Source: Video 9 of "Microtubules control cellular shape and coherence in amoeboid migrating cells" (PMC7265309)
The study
The authors film mouse dendritic cells, large immune cells that crawl in an amoeboid way, in collagen gels, under agarose and in microfluidic devices. They test what microtubules, and the RhoA activator Lfc (mouse GEF-H1, encoded by Arhgef2), which is known to bind microtubules, do in migration.

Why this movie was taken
It compares mature dendritic cells with Lfc (Lfc+/+, left panel) and from Lfc knockout mice (Lfc-/-, right panel) in a "path choice" device. One straight channel leads to a junction where it splits into four paths; the constrictions are 2, 3, 4 and 5 µm. Cells migrate toward a soluble gradient of the chemokine CCL19. The channels and cells are seen in grey transmitted light; the paper does not say what the cyan signal reports. Arrowheads were added by the authors. One image every 30 s; the printed clock (min:s) runs from 00:00 to 34:30, and some frames are repeated. Scale bar (top right) 10 µm.

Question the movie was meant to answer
How do cells with and without Lfc behave when they meet a junction offering several paths, and do they differ?

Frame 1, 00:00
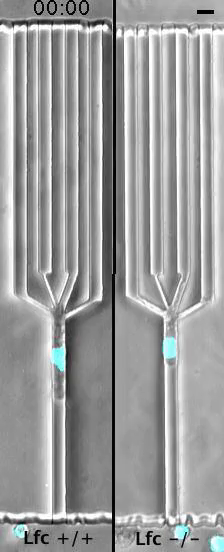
Each panel holds a mature dendritic cell confined in a channel and about to meet four pores of different width. Such cells sense CCL19 through CCR7 and crawl without needing strong adhesion: actin polymerisation pushes the front forward, while RhoA-driven actomyosin contraction squeezes and retracts the rear. At a junction one cell can probe several paths at once, so it must keep one protrusion, withdraw the others and bring its bulky nucleus through. Lfc is a candidate coordinator: microtubules hold it inactive, and their depolymerisation frees it to activate RhoA, which could trigger contraction locally. The knockout tests whether losing that link impairs retraction or the cell's coherence.

Both cells are already at the decision point, with their fronts at the junction. The Lfc+/+ cell stretches back about 50 µm, with a long trailing body behind the compact labelled region, which is probably the nucleus though the marker is not specified. The Lfc-/- cell has its labelled region close to its rear, and granular material in the junction and at least one branch suggests it has begun probing. One frame cannot show whether these differences reflect genotype or simply timing. Other labelled cells sit at the channel entrances, presumably on the side away from the chemokine source.

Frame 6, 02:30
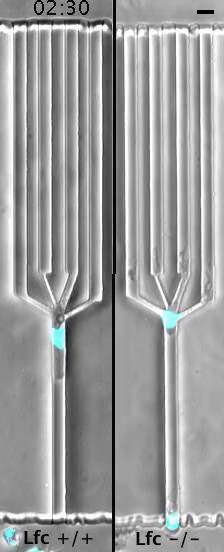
The Lfc-/- cell is now exploring all four paths with a single cell body. Granular protrusions already occupy parts of both outer branches and one inner branch at the start; the last inner branch fills from about 01:30. The farthest front reaches about 40 µm beyond the junction. Its rear and labelled region advance nearly 20 µm, mostly in the first 90 s. The labelled region then stalls at the junction and takes on a wedge shape, as expected if a bulky nucleus is being pressed against narrow openings. Rear retraction therefore still works without Lfc so far. In one outer branch, however, the cytoplasm linking front and body clears from the oblique stretch by 02:30. That front now has no visible link, although a very thin one could escape detection.

The Lfc+/+ cell barely moves at first, then speeds up after about 01:30, its rear and labelled region both advancing roughly 11 µm. Its granular front crowds into the junction and by 02:30 starts into one inner branch. This gap may be timing rather than genotype, since neither cell has yet chosen a path.

Behind the knockout cell, a second one pushes its front into the channel while its labelled region stays at the entrance.

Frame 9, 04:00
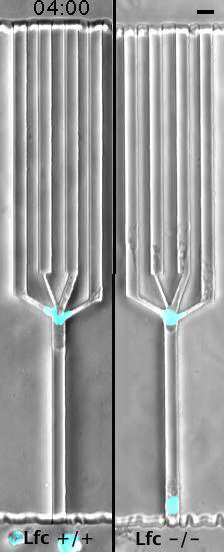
The Lfc+/+ cell has now also entered the decision phase, driving its rear forward while probing several paths. Its trailing end advances about 15-17 µm, shortening the body behind the junction. Granular cytoplasm fills one inner branch and reaches the bend of a neighbouring outer one, and a fainter trail starts along the opposite outer branch from 03:30.

Its labelled region first indents against the junction, then sends lobes into both outer branches. If this is the nucleus, pressure from behind, probably actomyosin contraction, is pushing it into competing openings. In other work, leukocytes use a forward nucleus to gauge pore size and take the easier path [PMC12307229], but this cell has not yet chosen.

The Lfc-/- cell keeps material in all four branches. One outer front gains about 25 µm and one inner front about 15 µm, while its labelled region and rear hardly move. Front extension therefore continues without body translocation. The advancing outer front trails only a short tapering tail that does not reach the bend, so its connection to the body is in doubt. The second knockout cell brings its labelled region into the channel.

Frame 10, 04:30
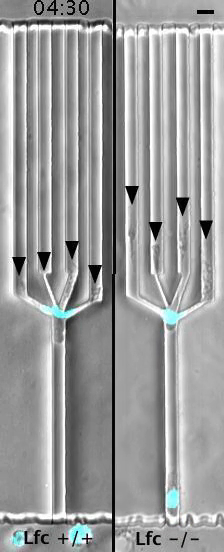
The Lfc+/+ cell now shares the same challenge as the knockout: one body feeding several competing fronts. Granular cytoplasm appears past the bend of the remaining outer path, while the fronts in the other outer path and one inner path lengthen by a few micrometres. The authors mark a fourth front in the narrowest-looking inner path, though I see little granular material there. Multi-path exploration is therefore not a knockout peculiarity. What may differ is how it is resolved.

The wild-type rear advances about 4 µm, and its labelled region flattens across the junction into both outer branches. If this is the nucleus, it is probably being pushed from behind and drawn along competing routes.

The Lfc-/- cell extends at least two fronts by roughly 5–10 µm, while its inner front in the narrower path, its wedged labelled region and its rear hardly move. A strand still joins the more advanced inner front to its bend, whereas the advanced outer front shows no such link. Actin-driven protrusion probably drives both. Neither cell has visibly withdrawn a branch, so Lfc's role in retraction remains untested.

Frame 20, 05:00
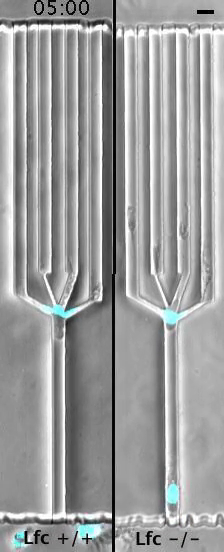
The Lfc-/- cell now appears to lose its hold on a second front. In one outer and one inner path, granular cytoplasm shifts forward by roughly 6–7 µm and gathers into compact clumps. The strand that joined the inner clump to its bend at 04:30 is no longer seen, and the outer clump already lacked a visible link. Gathering forward as the link vanishes is what a front would do if its neck had snapped or thinned beyond detection, so fragmentation probably begins here. Material remains in the other two branches, and the labelled region and rear stay put. Nothing suggests that a retracting body has pulled these fronts back before they parted.

The Lfc+/+ cell instead makes a small retraction. The granular cytoplasm that had passed the bend of one outer path shrinks back to the bend, while its fronts in the opposite outer path and the wider-looking inner path persist, and a trace appears at the mouth of the narrow inner path. The labelled region bulges up from the middle of the junction while still reaching into both outer branches, so the cell has not committed. Its rear gains only about 2 µm. Local actomyosin contraction could drive this retraction, but RhoA activity and microtubules are not visible here.

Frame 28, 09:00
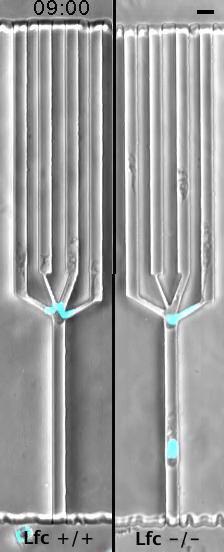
The Lfc-/- cell is now resolving the competition, but only partly. Granular cytoplasm in one inner path dwindles and is gone by 08:00, probably its first withdrawn branch, so loss of Lfc does not abolish retraction. Its labelled region stretches gradually into one outer branch, where the front gains about 20 µm. If this is the nucleus, the cell is probably committing there. Yet clumps in the opposite outer and remaining inner path move 25–30 µm farther while the rear gains only about 3 µm. The straight stretches behind both clumps stay clear, so they probably travel as fragments, although cytoplasm of the body still fills the oblique start of the inner path.

The Lfc+/+ cell refills the outer branch from which it had drawn back, and its fourth front grows in the narrow inner path. It now has granular fronts in all four paths, each still joined to the junction, while its rear advances about 9 µm and its labelled region becomes multilobed, still undecided.

The second knockout cell advances about 26 µm up the unbranched channel, keeping front and rear coordinated.

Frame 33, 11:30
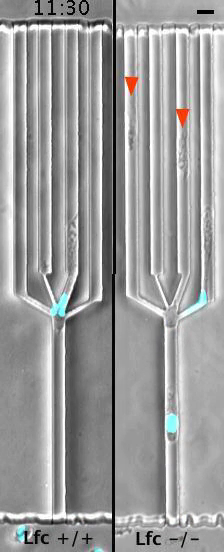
The Lfc+/+ cell is now resolving the competition. It withdraws both outer fronts, mostly after 09:30: one is empty by about 10:30, and the other leaves only a remnant in its oblique stretch at 11:30. The wider-looking inner front gains about 15 µm and the labelled region slides into that branch, though one lobe still lags and a small remnant persists in the other inner path. The rear does not advance; it bulges back about 3 µm, as if contracting branches were returning cytoplasm to the body. RhoA-driven actomyosin could do this, but it is not visible here.

The Lfc-/- cell moves its labelled region fully into one outer branch, reaching the bend, while unlabelled cytoplasm stays at the junction. The two clumps, now arrowheaded by the authors, advance roughly 15–25 µm more, still with no visible link across 60–90 µm of straight path. Over the same minutes the front in the nucleus-bound branch stays joined to the body by readily visible cytoplasm, so a missing link is meaningful. This strengthens the case for fragmentation, though a finer tether could escape detection. Nucleus-free fragments of other cells can crawl autonomously, so these may too.

The second knockout cell advances another 15–17 µm, intact.

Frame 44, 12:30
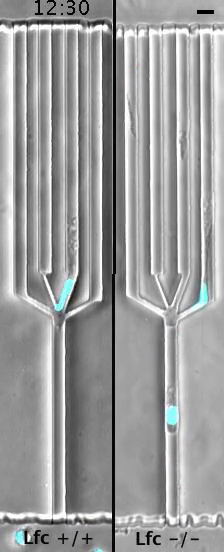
The Lfc+/+ cell now commits to one path as a single unit. Its labelled region, two-lobed at 11:30, gathers into one rod inside the wider-looking inner branch, its leading end advancing about 8 µm, while the granular remnant in the other inner path shrinks to a trace. The rear resumes, gaining about 3 µm, and the front hardly moves, so the body is catching up with the winning front. Rear and side-branch contraction probably drives this.

The Lfc-/- cell also moves its labelled region round the outer bend, about 5 µm, but cytoplasm stays lodged at the junction, as if rear retraction lags behind.

The two separate clumps shorten and darken. Their trailing ends move roughly 8–12 µm forward, while their leading ends hold roughly still. Collapse away from the body argues against recoil along a tether and favours fragments that have broken off, which evidently can still contract without Lfc. Whether they remain motile is unclear.

The second knockout cell advances about 5 µm, intact.

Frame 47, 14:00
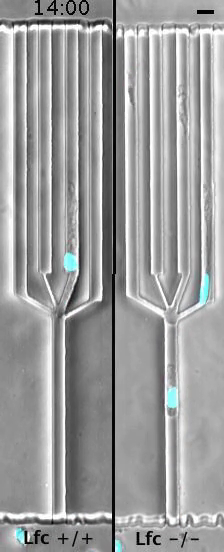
The Lfc+/+ cell has now brought its body past the tightest part of its chosen path. Its labelled region's trailing end moves about 23 µm, mostly in the first minute, while its leading end gains about 15 µm. The region therefore shortens from a rod to a near-round shape beyond the bend. If it is the nucleus, it has probably been released from the narrow stretch and has recoiled. The front advances about 20 µm along the same path with no new side fronts, though a tail still reaches back to the junction.

The separated Lfc-/- clumps settle the doubt about motility: they crawl. The inner one extends forward and then draws up its rear, gaining 15–25 µm; the outer one finishes shortening, then pushes out again. Such protrusion–retraction cycles far from the body support true fragments with working actin and contractility, and argue that Lfc loss impairs coordination rather than force generation.

The knockout body gains only 3–8 µm, its rear still at the junction. The second knockout cell advances about 10 µm, intact.

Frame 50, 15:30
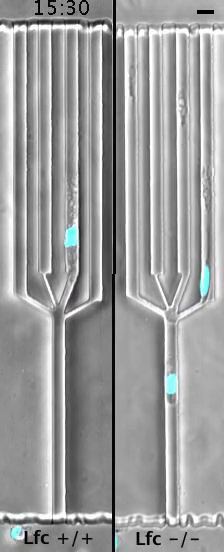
The Lfc+/+ cell finishes its passage by hauling in its tail. Its trailing cytoplasm leaves the junction and retracts up the narrow segment, ending near the bend by 15:30. The labelled region travels about 15 µm beyond the bend, while the front gains only about 5 µm, so the body is shortening onto its leading edge. Actomyosin contraction at the rear probably drives this, though RhoA activity is not visible.

The Lfc-/- body shows the reverse: its granular front advances about 10–12 µm, but its labelled region gains only 3–5 µm, so the stretch between them lengthens. A thin strand of cytoplasm still runs along most of that stretch, so this front remains tethered, unlike the two fragments. Cytoplasm still sits at the junction, so front–rear coupling is loose even in the chosen branch, but the front has not been lost.

The inner fragment contracts from both ends by a few micrometres, and the outer one draws up its rear, with little net crawling. The second knockout cell advances about 8 µm, intact, so the defect is not a general failure to move a cell body.

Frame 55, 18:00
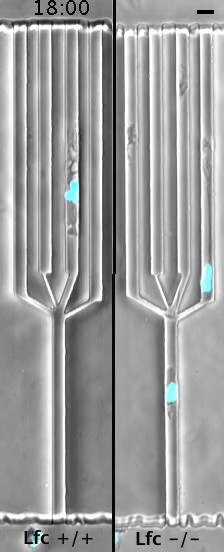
The Lfc+/+ cell now migrates as one polarised unit. Its front, labelled region and rear all travel about 27-30 µm along the chosen path at a nearly steady pace, so front protrusion and rear retraction are matched again.

The Lfc-/- body is still loosely coupled. Its granular front gains about 17 µm while its labelled region stays by the bend, stretching the segment between them to roughly 50 µm. A thin strand still spans that segment, so the front pulls ahead but stays attached. Most of the cytoplasm at the junction clears between 15:30 and 16:30, leaving a small residue, so the rear is delayed rather than abandoned.

The two separated fragments now move in opposite directions. The inner one advances about 15 µm, while the outer one reverses from about 16:00 and crawls about 35 µm back toward the junction. Such independent steering strongly supports physical separation.

The second knockout cell also reverses, moving back about 7-9 µm after 16:30 with granular cytoplasm spreading behind its labelled region. Polarity is therefore labile here, perhaps because the CCL19 cue is locally weak, but one reversing cell cannot tie this to Lfc.

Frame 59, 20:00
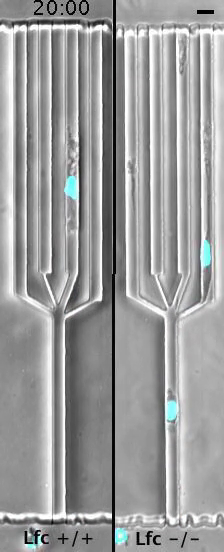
The Lfc-/- nucleated body now begins to catch up with its front. Its labelled region accelerates away from the bend, gaining about 14 µm, more than half of it in the last 30 s, while unlabelled cytoplasm behind it tapers as the rear pulls forward. The granular front spreads forward by up to 10 µm, but its trailing part hardly moves, so the stretch between them shortens to roughly 40 µm. The strand bridging that stretch darkens and runs straight from labelled region to front, as if under tension. The front may thus be helping to pull the nucleus free, and coupling is delayed rather than absent.

The two separated fragments keep opposite courses: the inner one advances about 12–18 µm, while the outer one crawls roughly 20 µm toward the junction. The second knockout cell's labelled region retreats about 11 µm; the cell then compacts as its junction-side end draws in.

The Lfc+/+ cell nearly pauses, its labelled region gaining only about 3 µm, yet it stays intact. Coherence therefore does not depend on continuous movement.

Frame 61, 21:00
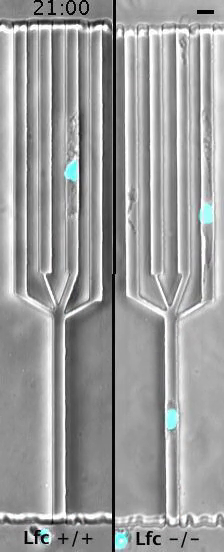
The Lfc-/- nucleated body now surges forward to rejoin its own front. Its labelled region moves about 24 µm, some 15 µm of it in the first 30 s, and shortens and rounds. If it is the nucleus, it has probably been freed from the constriction near the bend, with tension stored along the connecting strand carrying it forward. The front gains only about 5 µm, and the strand between them shortens as the body closes in. A thin, tapering tail still reaches back to the bend, so rear retraction continues to lag.

The outer fragment crawls about 15 µm further toward the junction, mostly early, pushing out a thin, kinked leading process. The inner fragment draws its rear up about 7 µm near the channel's end and at 21:00 seems to push a faint protrusion out through the far opening. The second knockout cell retreats about 5 µm, intact.

The Lfc+/+ cell resumes migration, with front, labelled region and rear each advancing about 8–10 µm, so it restarts without losing front–rear coupling.

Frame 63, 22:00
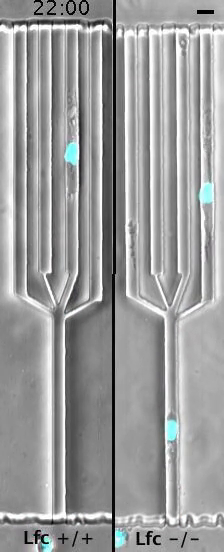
The Lfc-/- nucleated body now recovers its front-rear coupling by reeling in its tail. The thin process that reached back to the bend shortens, its end moving roughly 15-20 µm forward, mostly in the first 30 s. The labelled region gains about 12 µm, also mostly early, while the granular front hardly advances, so the cell is compacting onto a stationary front. Rear contraction, probably actomyosin-driven, therefore still works without Lfc, only late.

The outer fragment keeps crawling toward the junction. Its kinked leading process first straightens, then the whole fragment jumps about 15-20 µm in the last 30 s, rear included, so it can still coordinate both ends. The inner fragment draws up its rear about 5 µm near the channel's end; nothing of it is now seen outside the opening, so its first probe was probably withdrawn.

The second knockout cell consolidates its reversal, extending granular cytoplasm toward the entrance while its labelled region retreats about 6-7 µm.

The Lfc+/+ cell moves front, labelled region and rear together by about 10-15 µm, without the knockout's catch-up steps.

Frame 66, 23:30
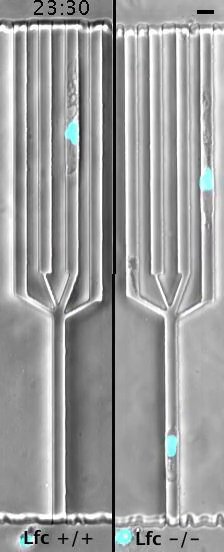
The inner Lfc-/- fragment now completes the journey without its cell body. Between 22:30 and 23:30 it passes from its channel through the far opening: material first spreads flat along the outer edge at 23:00, while part still lies inside, and by 23:30 a rounded body sits just outside with only a small trace left behind. A piece without a labelled region can therefore traverse the path on its own, probably using the actin and contractile machinery it kept. The outer fragment still crawls the other way: its rear moves about 20-22 µm toward the junction and its thin leading process reaches the bend.

The knockout's nucleated body keeps compacting. Its tail draws in roughly 20-25 µm, while its labelled region and front gain only about 8-10 µm, so late rear retraction is restoring a compact shape. The second knockout cell's labelled region retreats about 9 µm, with its entrance-side end nearly stationary.

The Lfc+/+ cell advances front, labelled region and rear together by about 13-15 µm, still one coupled unit. It has shed no visible fragment and trails the knockout's inner piece, so the knockout's cost is cell integrity rather than speed of its parts.

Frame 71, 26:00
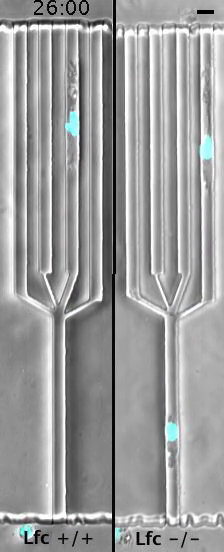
The outer Lfc-/- fragment now probes its way back to the junction. Its body settles at the bend by 24:30 and flattens there, while a process too thin to fill the channel grows down the oblique stretch. The process is halfway along at 24:30 and reaches the junction by 25:00, about 25 µm from the bend, and it stays extended at 26:00. The fragment therefore still makes a leading process and drives it through a narrow segment, now pointing away from the outlet.

The nucleated body has now restored front–rear coupling. Its tail shortens and compacts, the rear moving about 24 µm, while its labelled region gains about 18 µm and its front about 12 µm at a fairly steady pace. Loss of Lfc thus still permits coherent migration once the cell occupies a single path.

The second knockout cell repolarises again: it retreats about 3 µm until 24:30, then its labelled region advances about 11 µm toward the junction and its former leading end draws in as the rear.

The Lfc+/+ cell nearly stalls. Its front pulls back about 6 µm, then re-extends in the last 30 s as its labelled region advances a few micrometres. The fluctuating front never detaches, so its integrity survives hesitation.

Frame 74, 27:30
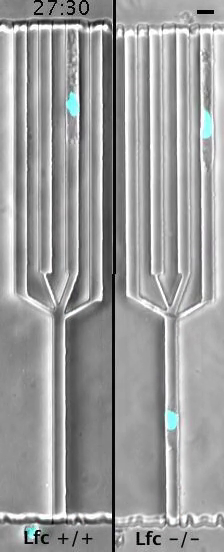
The Lfc+/+ cell ends its hesitation and restarts in an ordered, front-first sequence. Its front extends about 9 µm in the first 30 s while the labelled region and rear barely shift, then reaches the far end of the path. The labelled region and rear catch up over the next minute, gaining about 12 and 15 µm overall. Renewed actin-driven protrusion followed by rear contraction probably explains this order; neither is visible directly.

The outer Lfc-/- fragment repeats this order on a small scale. Its process stays extended to the junction while its body waits at the bend, then between 27:00 and 27:30 the body leaves the bend and slides into the oblique stretch. A fragment can thus hold a front and pull its bulk after it.

The Lfc-/- nucleated body keeps pace with the wild type: front, labelled region and rear advance roughly 11–14 µm, the labelled region nearly steadily. This supports the view that Lfc matters mainly for resolving competing protrusions, since in one path the two genotypes now look alike, though this is one cell of each.

The second knockout cell consolidates its turn toward the junction. Its labelled region gains about 7 µm, slowing, while its new rear draws in about 10 µm, mostly in the last 30 s.

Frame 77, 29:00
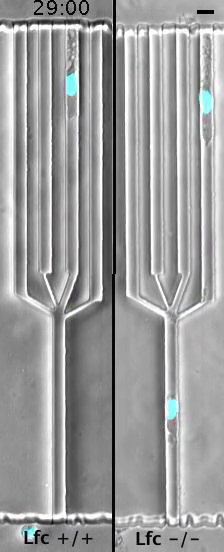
The outer Lfc-/- fragment now crosses the junction. Its body slides down the last part of the oblique stretch at 28:00 and spreads in the junction by 28:30. At that moment a process appears past the bend of the branch taken earlier by the nucleated body, and it grows more distinct by 29:00 while pale material still sits at the junction. The link between process and body in the intervening oblique stretch is faint, but the timing makes one fragment entering that route the simplest reading. Having turned back, it has now repolarised toward the outlet, along the path its own cell body used.

The knockout's nucleated body travels as one unit, its labelled region gaining about 13–14 µm steadily and its rear about 15 µm, with the front now close to the far opening. The Lfc+/+ cell keeps a similar pace, its labelled region advancing about 12 µm and its rear about 15 µm. Because its front already lies at the far end, its cytoplasm is either compacting there or starting to leave; no exit is clear.

The second knockout cell continues toward the junction, its labelled region gaining about 6–7 µm while a narrow, knobbed tail follows.

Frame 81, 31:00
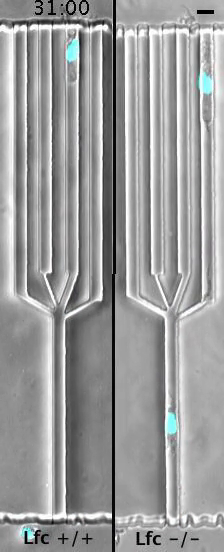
The Lfc+/+ cell is now leaving its path as one coupled unit. Its labelled region and rear each advance about 21 µm at a steady pace, faster than before, and the cytoplasm behind the labelled region keeps its length. Meanwhile the granular front between labelled region and far opening shrinks from roughly 28 to 7 µm, and ruffled material appears just outside that opening, faintly at 30:30 and clearly at 31:00. The front is therefore passing out and spreading as the confinement ends, with the body following.

The Lfc-/- nucleated body also stays coherent but moves half as far, its labelled region and rear gaining about 10–11 µm.

The outer fragment completes its crossing. It leaves the junction by 30:00 and enters the oblique stretch behind its leading process. That process reaches roughly 20 µm past the bend, draws back at 30:30 and lengthens again by 31:00. The body thus keeps moving while its front fluctuates, as in the intact cells.

The second knockout cell reverses yet again after 29:30, its labelled region retreating about 9 µm, so its turn toward the junction was only transient.

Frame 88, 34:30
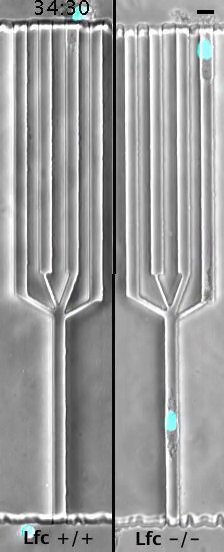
The Lfc+/+ cell now takes its labelled region out of the far opening, and most of the cell follows. That region passes the exit between 32:00 and 33:00. The rear keeps pace, gaining about 20 µm, then stalls and leaves a tail of roughly 10 µm just inside. This cell therefore reaches the outlet without visibly shedding a fragment, but its final tail retraction is not shown.

The Lfc-/- nucleated body approaches its exit as one unit. Its labelled region advances about 20 µm, slowing in the last minute, while its rear gains about 27 µm. Its front has begun to leave, with ruffled material spreading outside its opening from 33:00. Beside it, the material at the inner fragment's exit keeps changing shape and extends a long curved process at 31:30, so that fragment probably stays active.

The outer fragment clears the oblique stretch by about 32:00 and gathers just past the bend. Its front lengthens to nearly 40 µm by 33:30, then shortens by about half, its base barely moving. The second knockout cell shifts only a few micrometres back and forth.

Overall, both cells explored several paths, but only the knockout broke apart. This fits Lfc coordinating retraction of competing fronts rather than powering movement, though one cell of each genotype, without RhoA or microtubule readouts, cannot prove it.

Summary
Confined dendritic cells push fronts forward, probably by actin polymerisation, and draw up the rest by contraction. At a junction they must withdraw losing fronts while squeezing their bulk into one path.

Both cells fed fronts into all four paths, the Lfc-/- cell by about 02:00 and the Lfc+/+ cell between about 05:00 and 09:00. The Lfc+/+ cell emptied both outer branches by about 11:30 and the last competing branch by 13:00. It freed its tail by 15:30 and moved as one unit, its labelled region (probably the nucleus) leaving the path between 32:00 and 33:00.

The Lfc-/- cell withdrew one branch by 08:00, but two other fronts lost visible connection with its body early, one by about 02:30 and one by about 05:00, and then travelled independently. The inner one left its path between 22:30 and 23:30. The outer one turned back from about 16:00, crossed the junction at about 28:30 and entered the nucleated body's route. The nucleated body stayed tethered by a thin strand to its own far-advanced front, caught up with it at 20:00–22:00, and was near the exit at 34:30.

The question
Both cells explore every path, so Lfc is not needed for probing. They differ in resolving the choice: the Lfc+/+ cell retracts competing fronts and passes whole, whereas the Lfc-/- cell almost certainly fragments. At 09:00 both have material spread across branches; by 18:00 the Lfc+/+ cell occupies one path, while knockout pieces occupy three. The strongest evidence is the opposite movement of the two pieces between 16:00 and 23:30, which a shared body could hardly produce. In addition, a strand is easily seen in the nucleated branch but not behind either fragment.

The movie answers clearly for these two cells, but only partly for the genotypes. It follows one cell of each through the junction, and the mechanism, microtubules releasing Lfc to activate RhoA (known from other work [PMC12533555]), is not visible. Lfc-/- cells can still contract: branches and tails retract, though late. In the study's companion movie, an untreated cell likewise withdraws competing fronts and passes whole, while a cell with depolymerised microtubules breaks apart, with or without ROCK inhibition. Fragmentation at a junction is thus not unique to Lfc loss.

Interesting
1. The outer fragment turns back from about 16:00, crosses the junction and heads outward again along another path, while the inner one goes straight on. A fragment without a labelled region can evidently crawl, squeeze through a junction and repolarise, yet may hold direction poorly, or the local cue may be weak. The reversal is certain, the cause is not. Imaging fluorescent CCL19 with actin, centrosome and microtubule markers would separate these.

2. The second Lfc-/- cell repeatedly changes direction in the unbranched channel, between about 16:30 and the end. The cell ahead may have depleted chemokine, as dendritic cells can do through CCR7 in other work, or Lfc loss may make polarity unstable. In another movie of the study a cell without microtubules also reverses in a straight channel, but that treatment should free Lfc, so the causes need not be shared. I have low confidence in either. Comparing leading and following cells of both genotypes, with and without a non-internalised CCR7 ligand, would test this.

3. The Lfc+/+ labelled region sends lobes into competing branches before gathering into one, and rounds up once past the bend (14:00). The nucleus may help select a path by resisting narrow ones, as reported for leukocytes [PMC12307229]. I am moderately sure of the shape changes, less of their role. A confirmed nuclear marker, lamin A/C manipulation and enucleated cells could test it.

